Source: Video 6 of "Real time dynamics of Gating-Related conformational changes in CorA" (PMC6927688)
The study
The authors put purified wild-type CorA from the bacterium Thermotoga maritima, a channel made of five identical subunits, into artificial lipid membranes on mica. They scan it in liquid with HS-AFM while changing the Mg2+ concentration. Mg2+ is both the ion the channel carries and a ligand that binds between the subunits on its intracellular side.

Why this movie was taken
It is a high-magnification view of an individual channel in low Mg2+ (the exact concentration is not given for this movie), with the intracellular face towards the scanning tip. The channel sits in a densely packed membrane, so neighbouring molecules may be close by. There is no fluorescent label: colour reports surface height, dark being low and bright being high, over a full range of 2 nm. Single panel, stated frame width 17.5 nm (35 pixels), scale bar 5 nm. The scan rate is about 2 frames per second (about 0.55 s per image); the printed clock runs from 0.00 to 20.35 s. Each image is built up line by line.

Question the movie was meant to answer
What shape and height does the intracellular face of a single CorA channel have in low Mg2+, and does either vary over time?

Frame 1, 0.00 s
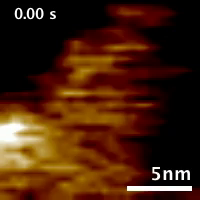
The system is CorA, a Mg2+ channel built from five identical subunits around one pore. In known structures, each subunit contributes two membrane-spanning helices and a large intracellular domain, and the five domains form a funnel beneath the pore. Mg2+ bound between neighbouring domains clamps them into a symmetric, closed ring. When intracellular Mg2+ falls, these sites empty, the subunits loosen and conduction becomes more likely, so the channel senses the ion it carries. Here the tip probes the funnel's intracellular face in low Mg2+, asking whether the released subunits hold one shape or keep moving.

At this first moment the protein surface shows no fivefold ring or clear central pore. It forms an uneven, elongated mass of intermediate height flanked by low ground, with a much taller peak at one edge that reaches the top of the 2 nm range. That peak could be a raised subunit domain or part of a neighbouring channel; one frame cannot separate them, nor fix where this pentamer ends. Height also jumps between adjacent scan lines, probably only about 3 ms apart because this view is cut from a larger scan. Domains moving within milliseconds could cause this, but so could unstable tip contact. The frame fits a loosened, asymmetric channel, but does not show whether its pore is open.

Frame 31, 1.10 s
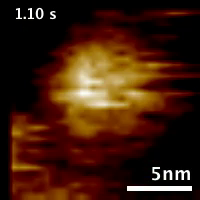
The channel now presents its intracellular face as one compact, tall protrusion, where 1.1 s earlier it was a low, ragged mass. Its central part rose over two successive scans, from intermediate height to near the top of the 2 nm range, and now spans roughly 8–10 nm, a plausible size for one CorA pentamer. The face is still not a fivefold ring: the highest ground lies off-centre, with a lower shoulder on the opposite side and no resolved pore. Probably, with few Mg2+ ions bridging the subunits, their domains tilt and rise unequally, so the funnel keeps changing shape. A change in tip contact could add to the apparent rise.

The tall edge peak has gone, and was already low one scan earlier, when high ground appeared along another border instead. Since it lay some 8–9 nm from this protrusion's centre, it more likely belonged to a mobile neighbour than to this channel. The blank border strip suggests the frame was shifted for alignment, but is too narrow to hide the whole peak.

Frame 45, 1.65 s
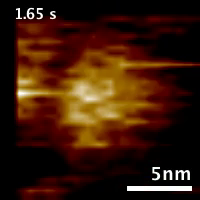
The channel's intracellular face loses height and breaks up: the compact mass of the last scan is now an uneven cluster of knobs on a lower body. The tallest knob lies near the middle, with two lower ones beside it across a shallow groove, about 2.5–3 nm apart. That spacing could fit separate subunit domains, but there is still no fivefold ring, and the groove is too shallow and irregular to call a pore. The reversal of the earlier rise suggests a flexible funnel moving among several shapes, rather than settling into one low-Mg2+ form. The tip probably crosses the whole channel in about 50 ms, so a domain would have to move faster than that to be drawn as several knobs; changing tip contact remains possible.

High ground on the flanking border now lies level with the channel, where it was several nanometres away along that border before. This probably is a mobile neighbour, although its brightest peak lasts only about one scan line.

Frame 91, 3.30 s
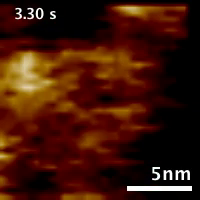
The channel's covered centre gives way to a low one, beside a tall flank that is probably a neighbouring molecule. By 2.20 s the middle has sunk to a shallow hollow among low, broken ridges, and the middle of the hollow keeps its place within about 0.5 nm over three scans. The domains have probably moved off the funnel axis and sit low around it, a loose ring-like arrangement too faint and incomplete for five subunits to be counted. Nothing shows whether the pore conducts.

The tall region lies about 6 nm from the middle of the hollow, beyond the 4.5–5 nm radius expected of one pentamer. A wider movie of the same membrane, labelled 0 mM Mg2+, contains these same scans, and there the tall ground runs on another 4–5 nm past this frame's border. That is too far for a raised domain of this channel, so my earlier reading of the flanking peak as a neighbour is supported. The wider movie also holds scans left out here: 2.20 to 3.30 s on the printed clock spans about 2.2 s, so both neighbour and low centre are more lasting than they appear.

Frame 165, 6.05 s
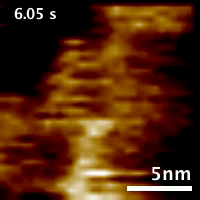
The channel keeps its low centre while the tall neighbour stays beside it, and then loses that neighbour. Through 4.95 s lower lobes curve around a shallow hollow that holds its place, and at 4.95 s they nearly surround it. The tall flank stays about 6 nm from the hollow's middle, as a packed neighbour would. The domains therefore probably sat around the funnel axis as a loose, low ring. Counting scans left out of this movie but present in the wider one, the arrangement lasted about 4.4 s from 2.20 to 4.95 s, so it is long-lived but not sharply ordered.

The next scan does not follow directly: about 7 s pass before 5.50 s, when the flank is lower and lobes of similar height stand around low ground, and another 1.1 s pass before 6.05 s. By then the flank has dropped to the floor of the height range, most simply because the neighbour moved away. The channel is left as an uneven body with no clear hollow, so its domains have probably lost their even arrangement.

Meanwhile, high ground spreads from the border patch below until it meets the channel and nears 2 nm, probably another mobile neighbour. Its boundary with the channel is unresolved.

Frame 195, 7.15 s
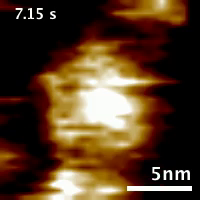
The channel returns to a compact, tall form like the one near 1.10 s. Within one scan its middle rises from intermediate height to the 2 nm ceiling, at least roughly 1 nm, while other molecules in the wider movie of this patch do not rise with it, so the change belongs to this channel. The peak holds its place through the next scan and spans many lines, so domain movement explains it better than a momentary tip jump. The peak, about 4 nm across, stands slightly off-centre on a lower body 9–10 nm wide, plausible for one pentamer. One or more intracellular domains probably swing upright over the funnel axis while others stay low, though clipping hides the true height. In the same study's depletion movies, taller and less symmetric molecules become common once Mg2+ is removed, which fits this form. High ground where a ring would have its opening shows the fivefold form is absent, but not whether the pore conducts.

The high ground below drops back at 6.60 s, then returns across a low groove, while the flanking patch sinks after 6.60 s. Contact from below is therefore not needed to raise the centre, and this channel's outline is now clearer.

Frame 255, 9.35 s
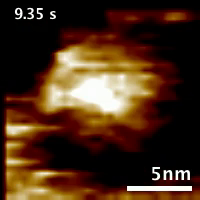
The channel opens into a ring, and by the later scans has closed over its centre again. The tall middle lasts through 7.70 s, about 1.1 s in all, with a lower lobe beside it. At 8.25 s that middle has dropped by at least about 1 nm in one scan, leaving roughly five unevenly spaced lobes around a low centre. This is the most pentamer-like view so far. The ring, about 10 nm wide, is set off by low ground, which supports one channel. Probably all five domains sat at similar heights around the funnel axis, so low Mg2+ does not rule out near-symmetry. In the same study's movie at 10 mM Mg2+ most channels are low-centred rings like this, so the arrangement probably resembles the Mg2+-bound, closed one.

How long the ring lasted is not shown here. The wider movie of this patch has about 4.4 s between the 8.25 and 8.80 s scans, and the low centre persists in the first omitted scans while neighbours crowd in. By 8.80 s the surface is ragged and its centre already stands above its rim; one scan later it reaches the 2 nm ceiling, suggesting a shape the channel revisits. The low centre marks the funnel mouth, not whether the pore was conducting.

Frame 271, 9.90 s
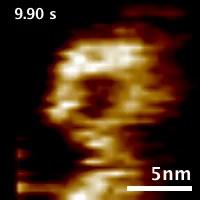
The channel swings back to a low-centred ring. Within one scan its centre falls from the 2 nm ceiling to near the floor, more than about 1 nm, leaving a hollow roughly 4 nm across inside a nearly continuous rim. Other molecules in the wider movie of this patch keep their height, so the drop belongs to this channel. Domains that leaned over the funnel axis have probably moved outward to the rim, so low Mg2+ leaves this channel switching between covered and open-mouthed shapes rather than excluding either. The rim is uneven: a tall, fused arc on one side, separate knobs on the flanks and a thin, low edge opposite. Five subunits cannot be counted cleanly, so this is ring-like but not fivefold. The hollow is far wider than an ion pore, so it marks the funnel mouth and not conduction.

A broken ridge now links the low edge to high ground below. It could be a mobile neighbour or a splayed domain; its line-to-line jumps leave that open.

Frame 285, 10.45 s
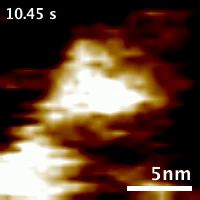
The channel covers its centre again, so this open ring, flanked by covered scans on both sides, lasted no more than about one scan. The hollow has risen from near the floor to the 2 nm ceiling, more than about 1 nm, under a fused mass some 7 nm by 4 nm. As it rose, half of the tall rim arc beside it sank while the other half kept its place. One or more domains have therefore probably swung inward from the rim over the funnel axis. The unchanged outer border beside the remaining arc argues against a simple sideways shift of the whole channel. Clipping hides the true height, and conduction remains unknown.

The ridge and high ground below have largely dropped away, while a taller mass now fills what was low ground beside them and nearly touches the channel's flank. It reaches too far inward for realignment alone. A neighbour moving several nanometres is likely, making a splayed domain a weaker explanation for the ridge.

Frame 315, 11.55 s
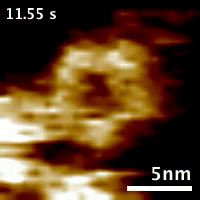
The channel reopens into a ring and this time holds it: the third clear ring lasts at least two scans, where the one at 9.90 s was gone by the next. By 11.00 s the covered centre has dropped from the 2 nm ceiling to near the floor, more than about 1 nm, so the domains over the funnel axis have probably swung back to the rim. At 11.55 s the hollow, some 3–4 nm across, keeps its place while the gapped flank fills in and the tallest rim knob falls closer to the others. Roughly five fused lobes now form a rim about 9 nm wide, the closest approach to fivefold order so far, though spacing is uneven. Low Mg2+ therefore still allows a near-symmetric arrangement lasting about half a second or longer. Whether the pore conducts remains unknown.

The tall mass beside the channel splits around a low groove, and its upper part now merges with the channel's flank. A mobile neighbour probably makes contact there, although realignment may add to the shift.

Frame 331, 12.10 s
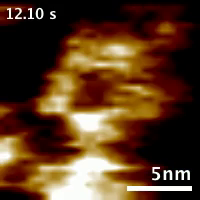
The channel keeps its funnel mouth open while its rim becomes less even. The third ring has now lasted at least three scans, about 1.1 s, so the open-mouthed shape can be more stable than the single-scan ring at 9.90 s suggested. The hollow stays low and in place, but the rim lobe nearest the high ground below rises to the 2 nm ceiling, the adjoining flank spreads outward by up to about 1 nm, and the opposite arc breaks into smaller knobs. Without Mg2+ bridges, individual domains can probably tilt while the funnel axis stays uncovered, so an open mouth need not mean fivefold symmetry.

The mass touching the channel's flank has largely gone, its ground dropping by more than 1 nm, most simply because a mobile neighbour moved away. The ring outlasts that contact, so the neighbour was not needed to prop it open. A narrow ridge again joins the raised lobe to the high ground below; a new neighbour contact or a splayed domain could explain it.

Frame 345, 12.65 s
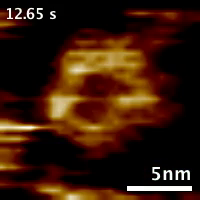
The channel keeps its funnel mouth open as the last contact below it breaks. The third ring has now lasted at least four scans, about 1.65 s, so the open mouth looks like a state this channel can occupy for seconds, not just a passing shape. The rim lobe that stood at the 2 nm ceiling sinks by roughly 0.5–1 nm to a thin, lower edge, and the hollow lengthens to about 4 nm into the space where that lobe's inner side stood. One domain has probably tilted down and outward, though part of the tall lobe may have been the neighbour itself. The rim is more level but still a broad fused arc facing a thin edge, without five countable subunits.

The ridge and most of the high ground below fall to the floor while the ring largely keeps its place, which favours a neighbour withdrawing over realignment. The faint bar across the hollow is only about one scan line thick, so it does not show two openings. Conduction remains unknown.

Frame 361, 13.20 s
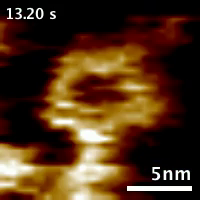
The channel keeps its funnel mouth open while the rim closes in on one side. The third ring has now lasted at least five scans, about 2.2 s. The far arc barely moves, but the thin edge that had tilted down rises and thickens inward, shortening the hollow from about 4 nm to 2–2.5 nm along that axis while its width stays near 5 nm. The domains there have probably swung partly back up and toward the funnel axis, so the mouth can narrow without being covered. The rim is more continuous, but five subunits still cannot be counted.

High ground below returns from near the floor to the 2 nm ceiling and joins this edge through a column. The edge and this ground were high together at 12.10 s, low at 12.65 s and are high again now. A returning neighbour probably lifts the domain or overlaps it in the image, so the withdrawal I favoured was brief at most; a splayed domain remains possible.

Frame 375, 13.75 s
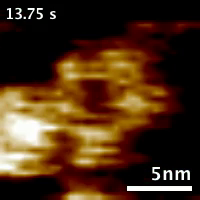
The channel keeps its funnel mouth open, but the mouth changes shape. This third ring has lasted at least six scans, about 2.75 s. The hollow narrows from nearly 5 nm to about 2–2.5 nm across, while lengthening slightly toward the edge that had thickened inward. Both flanks move inward, and one now carries a broad, taller lobe. Domains on opposite sides have probably tilted toward the funnel axis while those between them tilted back, as expected of subunits that lack firm Mg2+ bridges. The rim is again a set of uneven knobs; about five can be made out, roughly 60–95° apart around the hollow, though one merges with the mass beside it and cannot be assigned securely.

A tall mass now fills the low ground beside the channel and merges with one flank. It advances several nanometres while the ring shifts slightly the other way, so a moving neighbour explains it better than realignment. Its push could narrow the mouth, but the opposite flank moves inward too without touching it. The column below has sunk and broken up, probably as the neighbour there partly withdrew. Conduction remains unknown.

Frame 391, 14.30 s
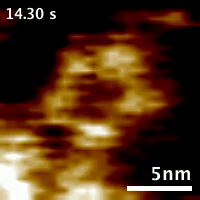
The channel now shows the clearest five-part ring so far, in the seventh consecutive open-mouthed scan, about 3.3 s in all. Five lobes, roughly 3–4.5 nm apart, surround a hollow that has widened from 2–2.5 to about 3.5–4 nm. Their uneven heights, with one near the 2 nm ceiling, make this a pentamer with approximate, not strict, fivefold order. The domains probably relaxed outward, so even with few Mg2+ bridges the subunits can return to near-symmetry.

The neighbour's tall mass has retreated about 3 nm, leaving a gap near the floor beside the ring. The flank it touched now stands out as a separate lobe, so contact may have distorted or masked that domain, although the mouth also widens on the untouched side.

The tallest lobe sits where I placed the top of the neighbour's column; that part more likely belongs to this channel's fifth subunit. High ground below has returned, still joined to it by a lower bridge. Conduction remains unknown.

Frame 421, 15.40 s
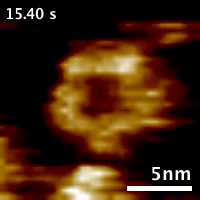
The channel keeps its funnel mouth open with no neighbour touching its lower or flanking rim, so packing against other molecules is unlikely to hold the ring together. The third ring has now lasted at least nine scans, about 4.4 s. One scan ago the mouth was narrower and partly filled. It is now a clear hollow about 3–3.5 nm across, roughly 1 nm below a nearly closed rim. Domains probably leaned inward and then swung back without covering the axis, but their fused arcs hide the five lobes countable at 14.30 s.

The lobe I assigned to the fifth subunit sinks from near 2 nm to intermediate height as the ground below drops away, yet stays attached to the ring as an outward spur. That supports the assignment and suggests a splayed domain, whose earlier extra height may have come from neighbour contact.

High ground below reappears, now separated from the spur by a gap, favouring a mobile neighbour. Conduction remains unknown.

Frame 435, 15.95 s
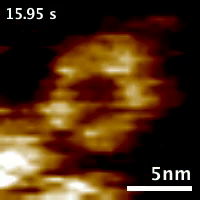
The channel keeps its funnel mouth open, in at least the tenth consecutive scan of the third ring (about 5 s), but the nearly closed rim loosens into about five uneven lobes, 2.5–5 nm apart. The hollow becomes wider and shorter, about 4 by 2.5 nm, as the flank beside the spur splits away across low ground. Domains have probably tilted apart, as expected when few Mg2+ ions bridge them, without covering the funnel axis. The split on the far flank is only about one scan line thick, so its sharpness may come from line-by-line imaging.

The spur holds its place and becomes the ring's lower lobe as the arc above it sinks, further support for a splayed fifth domain.

A mass at the 2 nm ceiling now fills low ground beside the channel, joined to the near flank by a lower bridge, probably a returning neighbour. Its contact might strain that flank, but the rim also splits on the untouched side, so contact alone does not explain the loosening. Conduction remains unknown.

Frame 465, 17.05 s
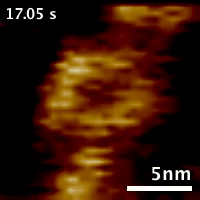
The channel loses its clear ring for one scan, then recovers it, showing that low Mg2+ does not prevent reassembly of the open-mouthed form. At 16.50 s the upper rim falls to low, ragged flanks around low ground, while the lower side jumps toward the 2 nm ceiling across nearly the whole channel between adjacent lines. Such a broad step suggests changing tip contact, so this is not secure evidence for collapse, and no tall mass covers the axis.

By 17.05 s a fused rim about 9 by 7 nm again surrounds a hollow of roughly 3.5 by 2 nm. Its domains have probably drawn together, though the rim is uneven, tallest on the near flank, and five subunits cannot be counted. Because the rim closes without the spur, and the knobs below lie beyond low ground, my assignment of that spur to a fifth domain weakens.

The neighbour's mass beside the channel drops to the floor, yet the ring persists. High ground above may simply be exposed by realignment. Conduction remains unknown.

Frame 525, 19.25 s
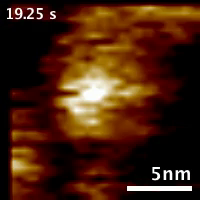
The channel gives up its long-lived open mouth and returns to the covered, tall-centred form seen near 1.10, 7.15 and 9.35 s. The ring lasts through 17.60 s, about 6.6 s apart from the doubtful scan at 16.50 s, with its rim already sinking and breaking into knobs. The printed clock then skips: the wider movie of this patch has about 2.2 s between the 17.60 and 18.15 s scans. In it the low centre persists for two more scans, so the ring lived nearly 8 s, and is covered in the next. By 18.15 s a broad mass near 2 nm stands over the axis, roughly 1 nm higher than before. Domains have probably leaned inward over the funnel, perhaps after their contacts around the rim loosened.

At 18.70 s the surface is lower and ragged, but the centre stays covered. By 19.25 s, about 1.1 s later, it has tightened into a peak about 4–5 nm across, capped at the 2 nm ceiling, on a lower body. Cover over several scans, while neighbouring molecules keep their height, makes a tip jump unlikely. Without firm Mg2+ bridges, the channel probably revisits both forms.

The ground below falls away while the centre is tall, so contact there is not needed to keep it covered. Conduction remains unknown.

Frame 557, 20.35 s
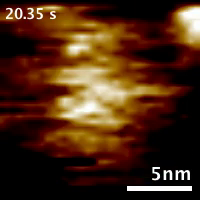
The protein being followed leaves the spot where the ring stood, so these last two scans do not simply show the same funnel changing in place. In the wider movie of this patch, the mass at 19.80 s is centred about 5 nm, and at 20.35 s about 9 nm, from the former funnel axis, and that spot sinks toward the floor. The view has been recentred on the moving mass: the tall neighbour that enters the border at 20.35 s has stayed where it was. The channel may have diffused several nanometres through the membrane within about 2 s, as the mobility of its neighbours makes plausible. A different molecule may instead have replaced it, because a scan is left out between 19.25 and 19.80 s and the link cannot be followed securely.

The mass is a ridge roughly 7 nm long at 19.80 s, much of it at the 2 nm ceiling, and staggered knobs mostly below that ceiling one scan later. Domains may have risen and tilted apart, but a molecule moving while it is drawn line by line would look similar. The securely covered stretch of this channel therefore ends at 19.25 s.

Up to then, the channel showed no single low-Mg2+ shape or height: it moved between covered, ring-like and low, uneven forms, as expected of loosely bridged subunits. Height alone cannot show which forms conduct.

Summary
CorA senses the Mg2+ it carries. In earlier structures, Mg2+ bound between the five intracellular domains clamps them into a symmetric, closed ring; losing it frees the subunits to move apart. Here one channel's intracellular face kept changing shape. It was low and ragged at 0.00 s and compact and tall at 1.10 s. From 2.20 to 5.50 s it showed a faint low centre beside a taller neighbour. Its centre was covered at 6.60–7.70, 8.80–9.35 and 10.45 s, with rings around a low centre at 8.25 and 9.90 s. A third ring lasted from 11.00 to 17.60 s, with a doubtful scan at 16.50 s, showing five uneven lobes most clearly at 14.30 s. The centre was covered again from 18.15 to 19.25 s, after which the followed mass left that spot. Probably the domains tilted toward and away from the funnel axis.
A wider movie of the same membrane, labelled 0 mM Mg2+, contains these scans from 2.20 s on and shows that the printed clock omits time: about 7 s before 5.50 s, 4 s before 8.80 s and 2 s before 18.15 s. Only 8.80–17.60 s is an unbroken run of any length.

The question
The movie answers this partly. It supports variation clearly: the face has no single shape or height. It can be tall over the centre (7.15 s), ring-like (12.10, 14.30 s) or low and uneven (6.05 s). The ring is roughly 9–10 nm wide, with a changing hollow 2–5 nm across. The centre moves by more than about 1 nm between consecutive scans, as from 9.35 to 9.90 s, while other molecules keep their height. The tall flank at 2.20–4.95 s lies about 6 nm off the axis and continues outside the frame, so it is probably a neighbour, not an asymmetric form of this channel. Absolute height is not resolved, because peaks clip at the 2 nm ceiling. In the same study's movie at 10 mM Mg2+ rings dominate, which supports a link to Mg2+ loss, but this one channel cannot prove it or identify conducting shapes. An open funnel mouth is not an open pore: the ring is more likely the closed-like form.

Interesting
1. A ring lasted at least 6.6 s just after Mg2+ depletion, while another at 9.90 s lasted one scan. Residual Mg2+ at some sites could stabilise the longer one, or Mg2+-free CorA may itself visit near-symmetric states: neutron scattering found the same average shape with and without Mg2+ (PMC8865849). Confidence is low, with few events and omitted scans. Dwell times from many channels across a Mg2+ titration, and in binding-site mutants, would test this.

2. The covered centre recurs. Domains leaning over the axis could form a distinct state, perhaps affecting ion access. Recurrence is fairly secure; the cause is not, since adsorbed material or a neighbour lying over the funnel could contribute. Faster line scans at several forces, and crosslinks restricting domain movement, would help; crosslinked channels could also be tested for Mg2+ flux.

3. Rim lobes sometimes change with neighbour contact: the lower edge was high at 12.10 s, low at 12.65 s and high at 13.20 s, yet the ring persisted. Neighbours might bias individual subunits without setting the overall form. Confidence is low because image overlap could mimic this. Comparing sparse with dense membranes would test it.

